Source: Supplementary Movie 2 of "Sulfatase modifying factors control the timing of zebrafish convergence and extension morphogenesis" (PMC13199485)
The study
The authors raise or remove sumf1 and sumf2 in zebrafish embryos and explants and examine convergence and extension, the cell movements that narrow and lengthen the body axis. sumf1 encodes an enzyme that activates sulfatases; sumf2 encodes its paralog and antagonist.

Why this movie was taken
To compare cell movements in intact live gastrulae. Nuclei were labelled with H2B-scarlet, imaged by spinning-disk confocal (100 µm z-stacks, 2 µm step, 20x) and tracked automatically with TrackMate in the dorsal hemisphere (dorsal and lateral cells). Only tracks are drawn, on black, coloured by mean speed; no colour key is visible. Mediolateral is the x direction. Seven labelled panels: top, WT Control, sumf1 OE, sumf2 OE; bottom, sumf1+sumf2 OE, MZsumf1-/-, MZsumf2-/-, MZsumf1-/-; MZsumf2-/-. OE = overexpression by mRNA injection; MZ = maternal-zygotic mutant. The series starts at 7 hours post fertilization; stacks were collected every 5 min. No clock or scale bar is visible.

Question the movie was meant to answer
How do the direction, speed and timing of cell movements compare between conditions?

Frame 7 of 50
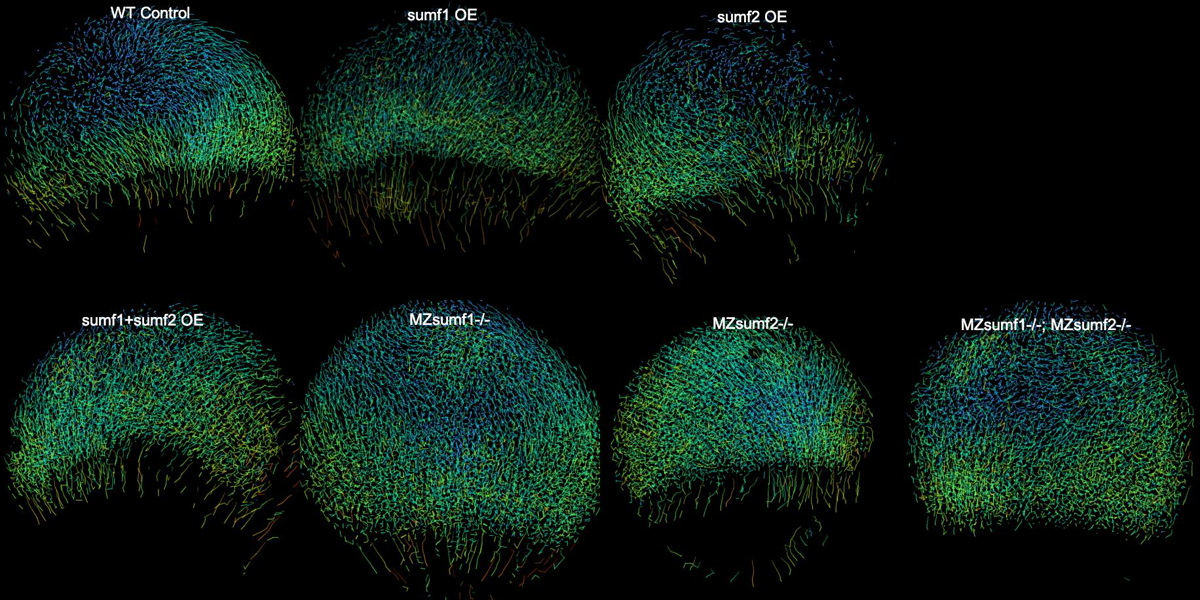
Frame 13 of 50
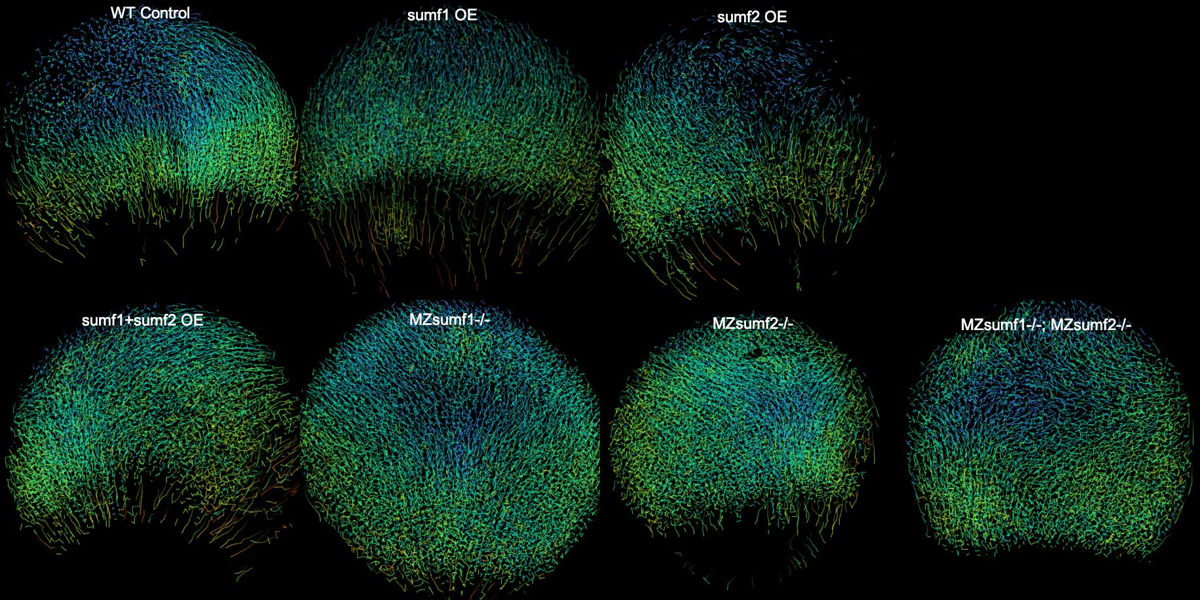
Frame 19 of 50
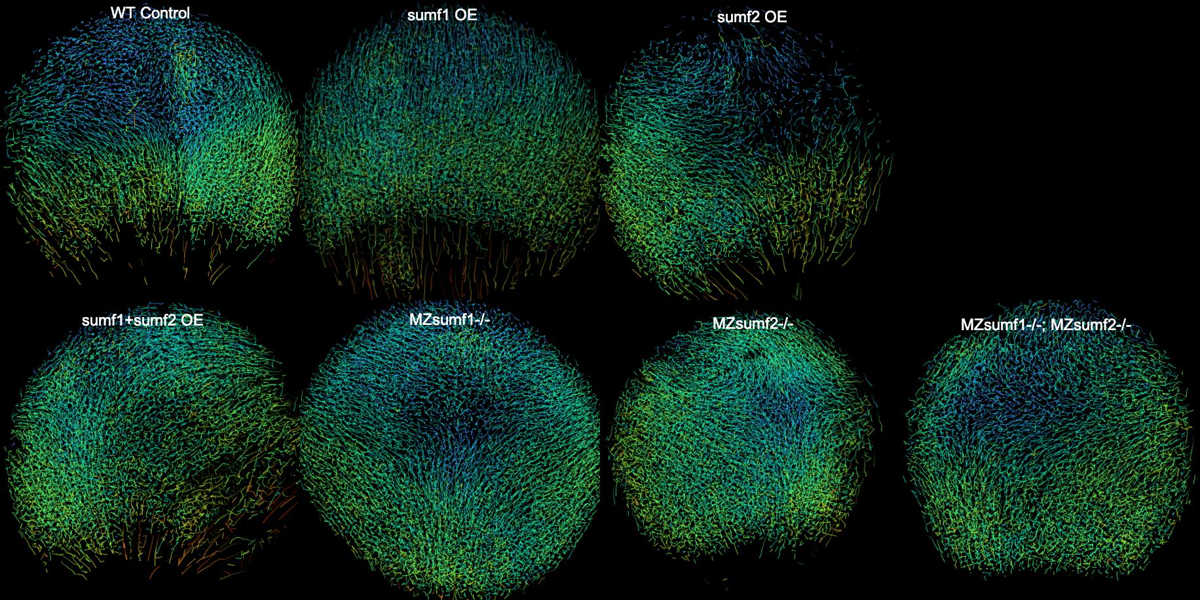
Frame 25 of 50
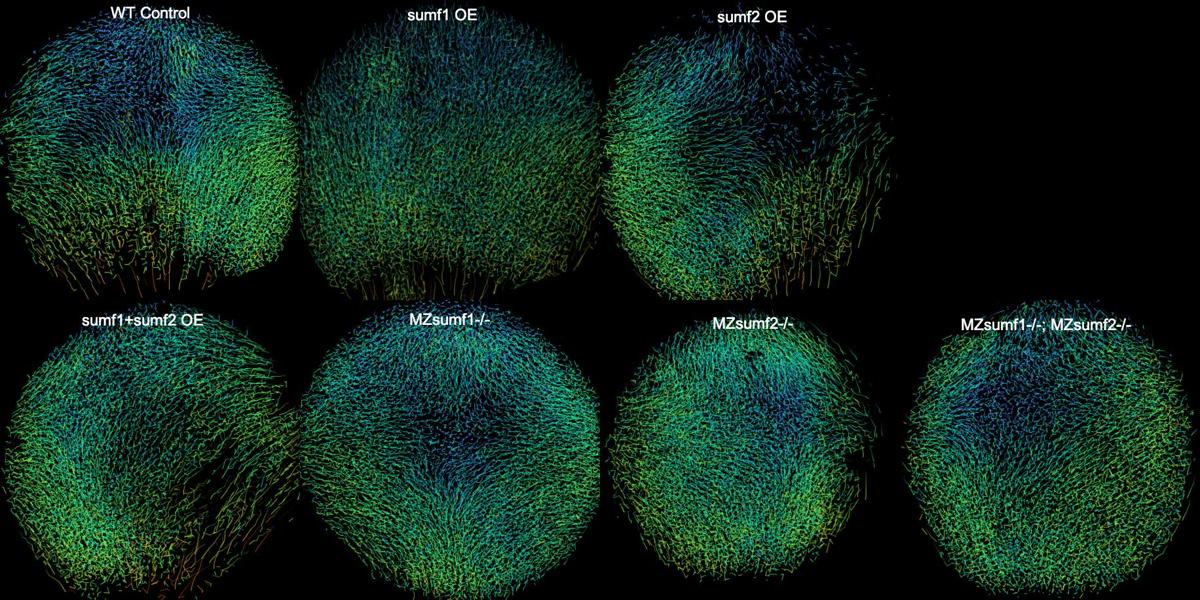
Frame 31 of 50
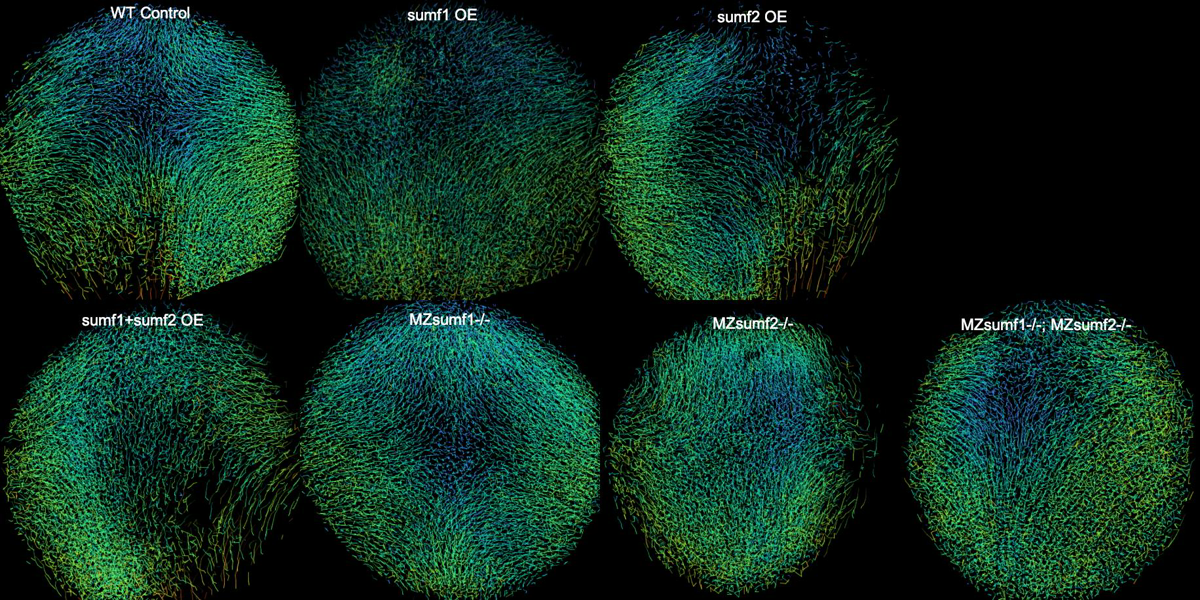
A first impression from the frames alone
Possible dorsal forerunner cluster and axial mesendoderm column in sumf1 OE, on time although flank convergence is late. Seen: at about frames 4-15 the sparse leading tracks are locally denser under a peak in the deep-cell margin. From about frame 15 a narrow column of faster tracks appears animalward at roughly the same mediolateral position and persists to about frame 31. Wild type shows a similar midline column from about frame 14. Known: dorsal forerunner cells lead the dorsal margin, and prechordal plate cells migrate animalward along the dorsal midline. Inference: the cluster and column could mark dorsal in this embryo. Dorsal would then be in view early, which weakens viewing angle as the explanation for the late inward turn. Anterior mesendoderm migration would also be separable from lateral convergence. The faint late midline lies nearer the panel centre, which counts against this or implies drift.

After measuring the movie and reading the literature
Dorsal side visible early in a late-converging embryo
In the one zebrafish embryo shown with extra sumf1, a clump of cells ahead of the tissue edge and a strip of faster cells above it suggest that the back of the embryo already faced the camera well before its flank cells turned inward.

What could not be tested comes first. The movie has no depth, no markers and one sumf1-overexpressing embryo, so cell identity and any effect of sumf1 are untested. The test of when the column migrates was run and did not establish it.

During zebrafish gastrulation, forerunner cells stay clustered ahead of the dorsal margin and move vegetally, while axial mesendoderm goes under the ectoderm and migrates toward the animal pole. The first reader proposed that both are visible in this embryo, although its flank cells turn inward late.

Both features are in the pixels (1 of 1 sumf1 OE embryo). A patch of short, crossing tracks about 85 um wide lies ahead of the margin, at about two or more times the density of most of the gap to its right, and moves vegetally until about frames 22-26. Above it, at the same mediolateral position, is a strip of faster tracks: 52-86 fast pixels per unit width against 0-11 beside it in frames 18-30. Wild type has a similar strip in frames 12-24, printed in Fig. 3E, but no equally compact patch. By eye, none of the other nine panels viewed shows both features.

A third measurement agrees: the line where vegetal tracks switch tilt lies at x=83-98 through frame 35 and then shifts toward the centre, as it also does in wild type. The same test nearer the animal pole was scattered. Dorsal was probably in view from the start, which weakens viewing angle as the explanation for the late turn.

'On time' is not supported. The strip's fast tracks move animalward relative to flanking surface tracks, with an interval excluding zero, in 2 of 7 time bins, and off-column tracks gave a similar value in one of these. The wild-type control passed in only 1 of 7 and ran the other way in one. Before frame 20 fast column tracks head vegetally in the laboratory frame, with the surface moving vegetally at 2-3 px per frame. The strip's brightest part does not advance, and the strip lingers to about frame 45 where wild type's fades by 32. Roll or a slow prechordal plate could each explain this.

The flanks turn at frames 26-28, against 12-14 and 21-22 on the two wild-type sides, but stage matching is uncertain. Over five embryos the paper reports convergence starting on time but slower, with wide spread, and excludes cells within 100 um of the midline. Its forerunner images are of wild type and loss-of-function mutants. Supplementary Fig. 7 was read only as legend and text.

The anatomy is known. What remains is a probable dorsal reference for this panel.

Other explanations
1. Cluster is a local crowd of enveloping-layer or yolk nuclei (about 15%): would fit its absence in wild type and its similar speed to neighbours; does not explain the density and crossing tracks so well. No marker.
2. Column is endoderm, or mis-linking between crowded layers that inflates mean speed and gives zig-zag tracks (about 25%). It fits the failure to show separate layer motion; it would still mark a double layer.
3. Column persistence reflects embryo roll or epiboly, not biology (about 60%): flanking surface moves vegetally 2-3 px/frame in frames 4-20, against about 0-1 in wild type.
4. Late flank turn is a staging or orientation offset (about 40%): the figure's wild-type '7 hpf' image looks like movie frame 14-18, though the legend starts the series at 7 hpf, and the two wild-type flanks alone differ by about 8 frames.
5. Dorsal elsewhere (about 10-15%): late midline lies at x about 110-142; drift, also seen in wild type, is the preferred explanation.

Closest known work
Nearest opened: PMC4958335 (passages): forerunners do not involute, stay clustered at the dorsal leading edge and move collectively vegetally, while axial mesoderm involutes and migrates anteriorly. Same arrangement; no sumf1. Also opened: PMC4339552 (passages), prechordal plate nuclear tracks, 2.38 um/min in controls, slower without sin1; PMC8481280 (passages), whole-embryo nuclear velocity and strain maps. Not opened, abstracts seen: PMC6365057, PMC7609436 (prechordal plate migration). PMC13199485 is the source. What is left as new: only that these landmarks can be seen in one sumf1 OE embryo; no new mechanism is shown.

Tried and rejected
Signed head-of-track matching: too few unambiguous heads in the dense column. Replaced by cross-correlation of newly drawn pixels, which recovered vegetal motion of leading tracks and inward motion of late flanks in both embryos, but gave wide or unstable intervals for fast column tracks in both sumf1 OE and wild type. Kymograph front in sumf1 OE: contaminated by the embryo's upper edge. Animal-side tilt-switch test: scattered. Gap profile of new pixels: contaminated by deep cells at the left. Frame check: frame 3 of this panel is partly drawn (840 bright pixels between 4,271 and 12,990) and frame 5 has a brightness jump; frames 6 onward are smooth.

